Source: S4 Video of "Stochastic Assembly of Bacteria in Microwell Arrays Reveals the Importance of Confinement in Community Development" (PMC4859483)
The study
The authors make silicon chips carrying arrays of microwells of different diameters (nominal depth 20 µm), seed bacteria into them by peeling off a parylene mask, seal the wells with a coverslip coated in LB agar, and follow the enclosed populations by fluorescence microscopy.

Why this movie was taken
It shows Pseudomonas aeruginosa PA-01 expressing GFP in 20 µm diameter wells after 24 h of incubation at 30°C. It is a single-panel view of a 4 × 4 group of wells (the round spots), from an inverted epifluorescence microscope; the growth series was imaged with a 10× objective. Colour is false colour for GFP intensity (apparently blue low, through green and yellow, to red high). Camera gain was reduced relative to the growth time-lapse to avoid saturation, so brightness cannot be compared directly with that movie. Playback is real time; the printed clock runs from 0.00 to 21.60 s over 121 frames, about 0.18 s apart. No scale bar; the well diameter gives the scale. The caption prints '20 m', taken here as 20 µm.

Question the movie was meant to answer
What do the bacterial populations in the wells look like after incubation, and what movement, if any, can be seen within them over seconds?

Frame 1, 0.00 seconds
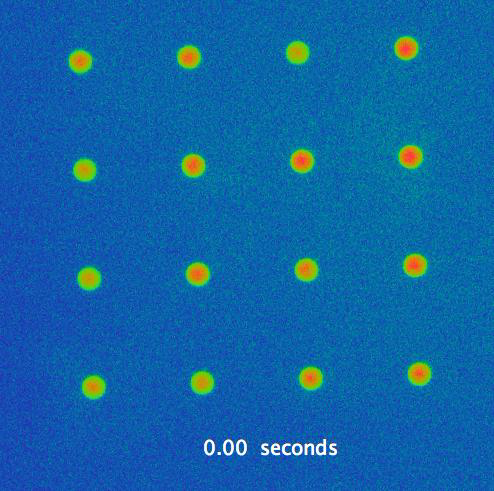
Each well holds a small, dense population of P. aeruginosa, a rod about 2 µm long that swims with one polar flagellum and crawls on surfaces with type IV pili. The agar lid supplies nutrients by diffusion over roughly 6 picolitres, room for at most a few thousand cells. GFP reports the bacteria in bulk, since a 10× widefield view sums fluorescence through the well's depth and does not resolve single rods here.

After 24 h, all 16 wells carry strong GFP signal across their full width, so the populations have probably grown dense. They are probably not sealed from each other: in the paper's growth series, which appears to show these same wells, bacteria had spread out beneath the agar from all but one well by 10 h. A faint haze around the end well of the second row is where one of the earliest outgrowths appeared. Signal falls toward each rim, but optical blur could cause this without cells clustering centrally. Neighbouring wells differ in brightness, probably reflecting cell number or GFP per cell, although a gradient also visible in the background contributes. GFP needs oxygen to mature and persists afterward, so brightness alone shows neither growth nor viability.

The next 21.6 s test whether these crowded cells still move. In other work free swimmers cover tens of micrometres per second (PMC6759568), enough to cross a well in about a second; shifting patches would show collective motion, whereas a packed, sessile population should hold its pattern. One frame cannot distinguish these.

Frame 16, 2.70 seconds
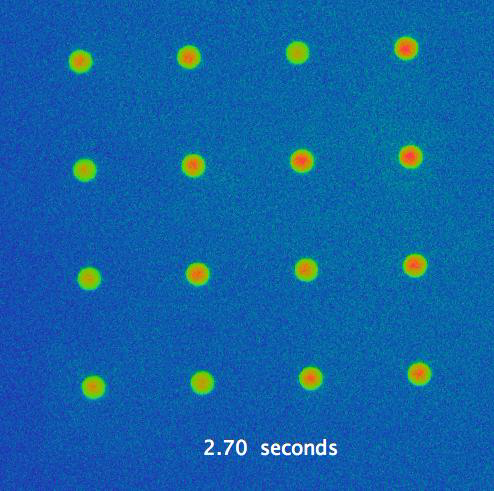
The bacterial populations dim slightly together while keeping their arrangement: over these 2.7 s all 16 lose about 2 to 3% of their signal on the display scale, and each keeps its GFP profile and, apart from near-ties, its brightness rank. Cells cannot divide, die or leave from every well in step so fast, so the loss is probably GFP bleaching as the excitation light comes on, or a drop in the lamp. The light between wells falls too.

No patch of signal travels across or around a well. Each population's centre of brightness, after shared jitter is removed, scatters by only about 0.02 µm. Freely swimming rods should do more: even a few thousand moving independently would leave chance imbalances between the two sides of a well, and these should shake the centre of brightness roughly three times as much. The population therefore does not behave like a loose suspension of independent swimmers.

This does not show that the cells are still. Close packing evens out chance imbalances, so a crowd could shift or circulate as a body with little change in brightness. A few swimmers among many stationary rods, or slow pilus-driven crawling, would also go unseen.

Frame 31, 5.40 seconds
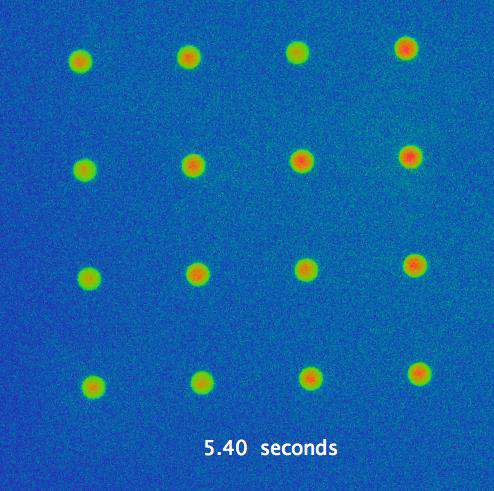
The populations continue to dim together, by about another 1%, roughly half the loss of the preceding interval, and still show no rearrangement. A shared, slowing decline fits bleaching of GFP better than bacteria dispersing, which would differ from well to well. Every well otherwise keeps its profile and its place among its neighbours, and no patch of signal travels across one.

One of the dimmer populations, second in the row nearest the clock, seems to have a slightly brighter spot off its centre. It is no larger than the irregularities that come and go in this and other wells between frames, so it need not be rods crowding together.

Reshuffling by motile rods would leave a trace in time: an excess of cells on one side should take a few frames to disperse, at swimming speeds up to tens of micrometres per second. The irregularities here show no such memory from one frame to the next, as expected of camera noise. The flicker is therefore not a sign of motility, and the cells probably exchange places little, although coordinated motion of an evenly packed crowd is not excluded.

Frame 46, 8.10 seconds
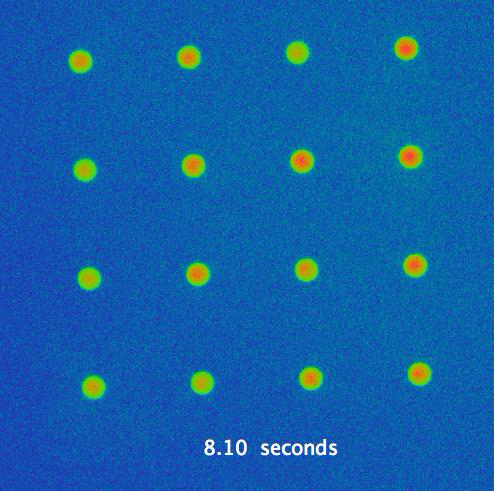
The populations hold their overall distribution while their common dimming slows to less than 1% over this interval. The brightness ranking persists apart from near-ties, and no patch travels across a well. The dimmer population nearest the clock shows its usual centre-weighted profile, without an off-centre spot. In the brightest wells, the small peaks also change shape from frame to frame without following a path.

Motile bacteria can look quite different at this magnification. In the paper's recording of freshly seeded 40 µm wells, clumps and gaps of bacteria visibly rearrange, and a local excess of signal takes about a second to fade. Nothing comparable appears here. Those wells are larger and far less crowded, so the contrast does not by itself prove that these cells have stopped swimming: crowding alone would smooth out the gaps that make movement visible. It does argue against fast, independent swimming through open liquid. Cells jammed together, or moving as an even crowd, remain possible.

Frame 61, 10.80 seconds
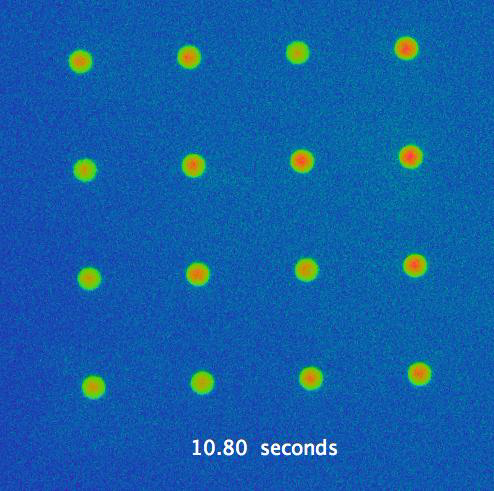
The populations keep their arrangement, and their dimming has slowed to about 0.4% over this interval; together they have now lost about 4% of their starting signal on the display scale. The wells dimmed fastest at the start, whereas the light between them has fallen more evenly. A lamp change alone should lower both along the same curve, so bleaching of the bacterial GFP probably contributes. The shared loss does not hide a redistribution, because each population's brightness stays balanced about its centre.

No population shifts toward one wall, which argues against a strong, ongoing collective migration such as aerotaxis within the plane of view; movement toward or away from the agar lid would be largely hidden by the depth-summed signal. In the two brightest wells of the second row, the central peaks change outline without drifting or circulating.

Flagellar rotation needs an ion gradient, which dense, oxygen-limited cells might struggle to maintain, but nothing here measures oxygen or swimming. Jamming would be enough to explain the lack of visible exchange.

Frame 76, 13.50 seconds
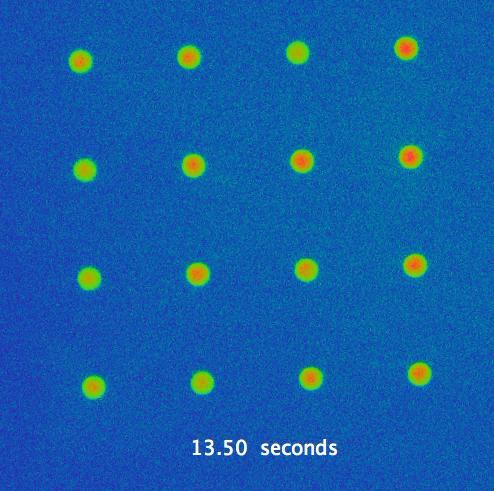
The bacterial populations keep their centre-weighted profile, with no patch moving across or around a well. Their shared dimming is now only about 0.4% over the interval. The brightest population's central peak broadens, breaks up and becomes compact again, but these changes follow no path, and small differences between single wells at this moment are within the flicker between frames.

Swirling deserves a separate test from random swimming. In other dense bacterial suspensions, vortices can be about as wide as these wells, and confined cells in small wells can turn as a single swirl (PMC8112864). Even a patch a few per cent brighter circling once every couple of seconds would sway a population's centre of brightness rhythmically, and no such sway is seen. A perfectly even crowd could still rotate unseen, but that requires both uniform packing and cells that carry nearly equal GFP. The frames therefore argue against large shifts in density and against uneven, swirling crowds, while a uniform circulation remains possible.

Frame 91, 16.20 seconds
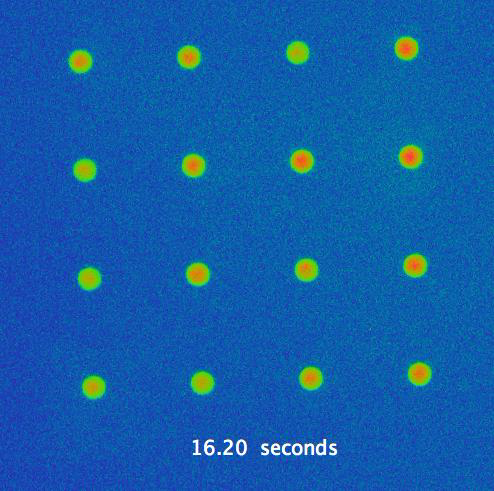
The populations have reached a nearly steady brightness: the common dimming seen earlier has almost stopped over this interval, while the light between wells still falls slightly. No GFP-bright patch crosses or circles a well, and the central peak of the brightest population keeps changing outline without drifting.

Differences between wells have now outlasted 16 s of flicker, so they are not momentary effects of where cells happen to be. They probably reflect the 24 h history of each population, along with uneven illumination. In the paper's growth series, which appears to show this same array, the wells lit up at different times between about 5 and 10 h, and those brighter at 6 h tend to be brighter here, even allowing for a smooth gradient across the field. That link favours growth history over chance, though it does not say whether the difference now lies in cell number or in GFP per cell.

The wells were also open to loss: cells had spread from nearly all of them in that series. Over seconds, however, no well visibly gains or loses cells to its neighbours.

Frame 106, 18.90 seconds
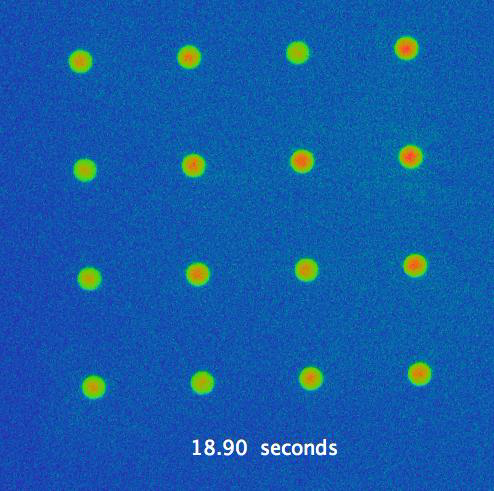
The populations remain in the same steady state: over these 2.7 s none gains, loses or shifts GFP signal beyond the usual flicker, and the central peak of the brightest one changes outline without drifting.

The lasting differences between wells say more. The brightest populations lie mostly toward the side where the background is also brighter, so uneven illumination probably contributes. It cannot easily explain the third population of the first row, which stays dimmer than both its row neighbours. In the paper's growth series, the well at this position was the late starter: almost dark at 6 h when its neighbours were bright, and the only one with no bacteria spreading from it at 10 h. If this is the same array, as the matching layout and outgrowths suggest, that population was delayed by some hours and has still not matched the others.

What delayed it is unknown; few living founders, a long lag or damaged cells would all fit. Nor is it clear why the difference persists after 24 h, when a full well should have caught up. Lower final packing, less mature GFP or local supply of nutrient and oxygen could each keep it dimmer.

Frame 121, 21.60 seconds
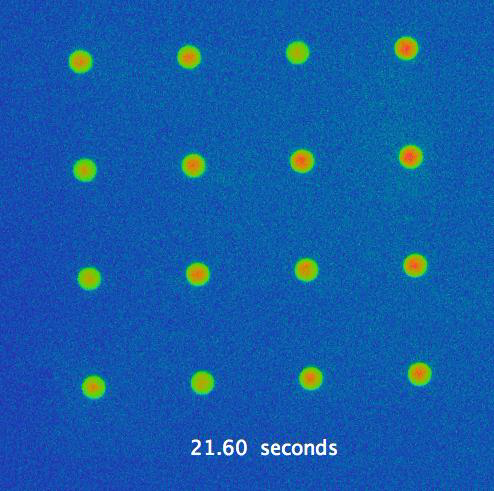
The populations end the movie in nearly the arrangement they began: all 16 keep strong GFP signal across the well, brightest near the centre, about 4 to 5% dimmer than at the start on the display scale, with no further clear loss in these last 2.7 s. The dim third population of the first row is still dimmer than both its row neighbours, so that difference has a lasting cause.

Over 21.6 s, then, the bacteria show no large-scale shift in density and no sign of reshuffling, as expected if packed cells fill most of each well. A loose population of independent swimmers is unlikely. Jammed or slowly crawling rods fit most simply, while a few swimmers or an even crowd circulating together would still go unseen. Marking a minority of cells, or bleaching one side of a well and watching it refill, would tell these apart.

The space between wells is probably not empty of bacteria. Faint, uneven halos surround a few wells, strongest around the end well of the second row and the first well of the bottom row. These are where bacteria spread earliest beneath the agar in the paper's growth series, so they are probably thin layers of escaped cells, though glow scattered from the wells may add to them.

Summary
Each well holds a separate P. aeruginosa population beneath nutrient agar. GFP reports the bacteria in bulk: the signal sums many rods through the well's depth, so it shows where fluorescent cells are concentrated but not how each one moves. At 0.00 s, after 24 h at 30°C, all 16 wells are already filled across their width with strong signal, probably dense populations. Faint halos around a few wells coincide with the earliest outgrowths in the paper's growth series, which appears to show the same array, so some bacteria have probably spread under the agar.

From 0.00 to 21.60 s, no patch of signal crosses or circles a well, and the main brightness differences between wells persist. All wells dim together by about 4 to 5% on the display scale, about half of it in the first 2.7 s, then level off after about 13 s. The light between wells also falls, more gradually. This suggests bleaching, perhaps with a lamp change, rather than cells dispersing. Small irregularities, such as the off-centre spot at 5.40 s, are no larger than frame-to-frame noise. Growth is too slow to judge in 21.6 s.

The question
The movie answers this partly. It clearly shows what the populations look like in bulk: every frame from 0.00 to 21.60 s has 16 discrete, GFP-filled wells, brightest near the centre, though blur could produce that profile. It shows no movement of cell density. The flicker carries no memory from one frame to the next, and each population's centre of brightness scatters by only about 0.02 µm once shared jitter is removed. A few thousand rods swimming independently should shake it roughly three times as much, so a loose, freely swimming population is unlikely. Packed, jammed or slowly crawling cells fit most simply. A minority of swimmers, or an evenly packed and evenly labelled crowd circulating together, could still look like this. The movie therefore does not exclude all motility, and cannot show viability.

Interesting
First, neighbouring populations differ lastingly in GFP. The third in the top row stays dimmer than both its row neighbours, and the second in the bottom row dimmer than both of its own, so a smooth illumination gradient is not enough. In the growth series the top-row well was the last to light up, and wells brighter at 6 h tend to be brighter here. Growth history is therefore a likely influence, but I cannot say whether it now acts through cell number, packing or GFP per cell. Flat-field correction, confocal cell counts and a constitutive second reporter would help.

Second, the populations probably exchange places little, in contrast to the visibly rearranging bacteria in the paper's freshly seeded 40 µm wells. My confidence is moderate, because crowding itself hides movement and the display scale is not calibrated. Sparse labelling, or bleaching half a well and watching it refill, compared with fixed cells and with flagellar and pilus mutants, would test it.

Third, the common dimming is faster at first in the wells than between them, so a lamp change alone does not explain it; bleaching of bacterial GFP probably contributes. I am confident of the dimming, less so of its size and cause. Raw intensities, a stable fluorescent reference and a test of recovery in the dark would separate these.

